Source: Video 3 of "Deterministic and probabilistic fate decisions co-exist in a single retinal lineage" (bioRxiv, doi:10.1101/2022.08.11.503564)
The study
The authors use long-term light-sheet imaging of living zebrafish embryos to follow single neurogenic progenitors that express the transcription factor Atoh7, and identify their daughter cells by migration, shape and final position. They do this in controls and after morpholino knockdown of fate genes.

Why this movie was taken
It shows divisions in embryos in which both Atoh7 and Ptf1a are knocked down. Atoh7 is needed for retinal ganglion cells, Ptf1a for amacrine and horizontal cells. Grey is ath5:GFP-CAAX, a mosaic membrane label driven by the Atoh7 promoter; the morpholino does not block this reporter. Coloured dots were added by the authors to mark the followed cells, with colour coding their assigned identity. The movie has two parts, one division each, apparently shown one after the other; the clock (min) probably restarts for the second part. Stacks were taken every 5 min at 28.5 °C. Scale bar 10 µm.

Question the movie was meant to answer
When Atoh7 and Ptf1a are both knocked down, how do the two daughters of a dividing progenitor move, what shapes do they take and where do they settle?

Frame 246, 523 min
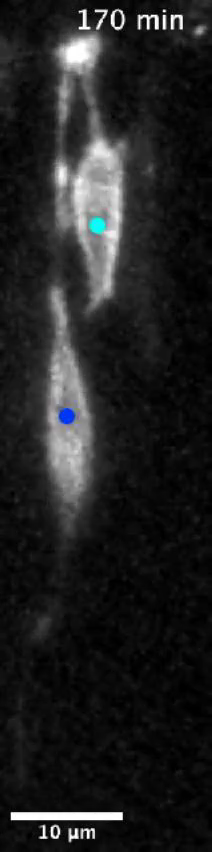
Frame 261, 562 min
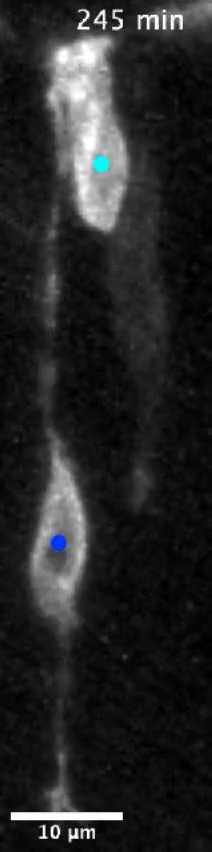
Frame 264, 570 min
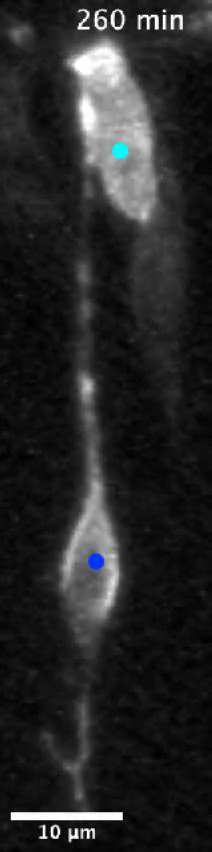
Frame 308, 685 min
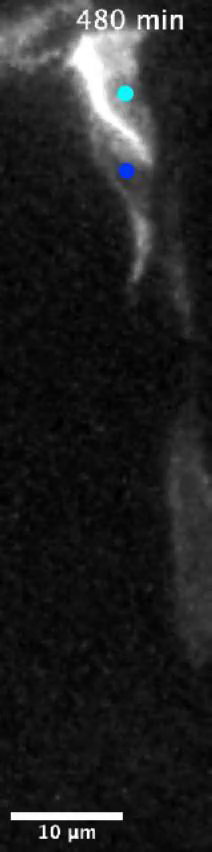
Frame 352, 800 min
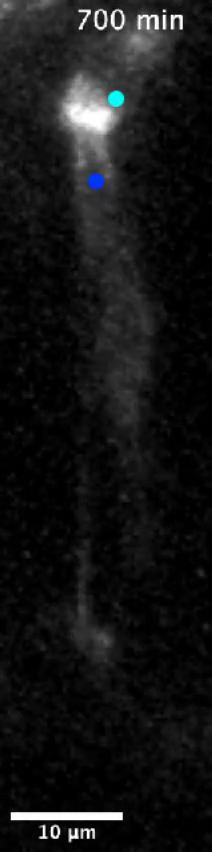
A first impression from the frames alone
The bipolar-like cell takes a deep detour before its return, possibly the route of an inhibitory fate it could not adopt. Seen: her soma went to about 48 µm, put out a lateral spike near 210 min and a branching basal process by 260 min, then climbed to about 12 µm and finally moved basally again after 700 min. From other work: zebrafish horizontal cell precursors travel basally toward the amacrine layer and then return apically, and loss of Ptf1a diverts inhibitory precursors to other fates. Inference: a cell starting on a horizontal- or amacrine-type route may have switched to a bipolar fate mid-migration after knockdown. A normal bipolar precursor with a two-way route, or crowding, would explain it as well.

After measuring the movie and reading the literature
Bipolar-labelled retinal cell dives deep before returning
In a zebrafish retina lacking two fate genes, one newborn cell labelled as a bipolar neuron slid nearly 50 micrometres inward, climbed almost back to the surface and later settled in between, but the movie has no marker that could show whether it began on the route of another cell type.

What the movie cannot show comes first: it has no ptf1a or vsx reporter, and no normal bipolar cell is followed from birth in any of the three movies. The proposed fate switch is therefore untested, and the claim rests on one cell.

The journey itself is real. The bipolar-labelled daughter drops to about 40 µm (from the frame top), rises to 29 µm, drops again to 53 µm, about 48 µm below the apical surface, and stays there for 80 minutes. It climbs at about 34 µm per hour, spends 430-700 min near 15 µm beside its photoreceptor-precursor sister, then moves inward to 25-29 µm. Jitter is about 2 µm and the sister moves independently, so drift is excluded. The short side spike at 210 min and the forked basal tip at 260 min are visible. Identity is clear through the detour; from 410 to 700 min the two cells overlap.

Two-way movement is common here: 5 of 6 control cells go down and come back by 10-19 µm. The size is not: 0 of 6 control cells return by 30 µm, whereas 3 of 4 cells in this double-morphant movie do, this one by 40 µm. One of those three is this cell's own photoreceptor-precursor sister, a type that controls also make, which points to something shared by the condition, stage or retinal thickness rather than to a fate switch. With two divisions and unmatched embryos, that is only a hint.

Shape speaks mildly against an inhibitory return. Horizontal precursors release the apical surface after 2-4 hours and return multipolar (PMC9208757). This cell stays a spindle, and its apical process is detected in every frame from 170 to 300 min, with a lapse at 325 min. But inhibitory cells also start spindle-shaped (PMC4529032), its depth equals that of an inhibitory neuron in the Prdm1a movie, and a thwarted ganglion-cell slide is as plausible, since Atoh7 is missing too. None of these can be excluded.

The paper prints stills of this cell in Fig. 3H. It plots no bipolar path (Fig. 1B), gives only fate times for double morphants (Fig. 4), and assigns bipolar identity from shape and position.

I read this as a large example of two-way radial movement, with its cause open. Tracking several such cells with ptf1a and vsx1 reporters beside stage-matched control precursors would decide it.

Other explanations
(1) Inhibitory-type route then fate switch, about 20%. For: depth matches the Prdm1a-morphant inhibitory neuron (50.7 µm from frame top) and its long stay resembles an amacrine route; a control HC goes down and returns; inhibitory cells begin spindle-shaped and apically attached (PMC4529032). Against: no multipolar phase; apical process still detected well beyond the 2-4 h when horizontal cells detach (PMC9208757); excursion larger than the control HC. (2) Aborted ganglion-cell-type translocation, about 20%. For: Atoh7 is knocked down too; RGCs descend by bipolar translocation with both attachments (PMC5767219); quick drop with apical and basal processes. Against: no axon seen, full return, no marker. (3) Normal two-way bipolar route or late progenitor, not a converted cell, about 10% on its own: identity rests on shape and INL position. (4) Mis-tracking in the deep detour, about 5%; after 480 min about 10%. (5) Drift, under 3%.

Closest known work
Nearest opened: PMC9208757 (passages): horizontal cells migrate down and then up, first spindle-shaped and apically attached, then detached and multipolar. Same: down-then-up. Differs: this cell remains radial. PMC4529032 (passages): inhibitory neurons share an initial bipolar basal phase, then turn multipolar. PMC2746205 (passages): ptf1a:GFP cells reach mid-retina and some return to the horizontal layer; bipolar cells are ptf1a:GFP-negative at 120 hpf. PMC5767219 (review, passages): RGC bipolar translocation; photoreceptor precursors more basal before apical division; bipolar precursors spindle-shaped. PMC7538155 (abstract opening only): crowding and nuclear movement in progenitors. What is left as new: one measured birth-to-INL track of a bipolar-labelled cell from an Atoh7/Ptf1a-depleted progenitor; I found no such track in what I opened. Recalled, not opened: photoreceptor two-way migration work and Ptf1a fate-switch work.

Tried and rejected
Drift: rejected. Dot misplacement when deep: rejected by membrane outline. Automatic soma outlines: failed in many frames. First apical-process trace: its shifted control climbed onto other cells, replaced by a local-contrast ridge test with an empty-tissue control. Argument that part-1 PRpr cells make the deep trip ordinary: withdrawn, because control PRpr go only 13-18 µm and part 1 is the same knockdown. Part-1 dots are sorted by depth, not followed by identity, so its numbers describe the deeper and shallower of the two at each time. Absolute comparison with Fig. 1B: not used, since embryos and references may differ.

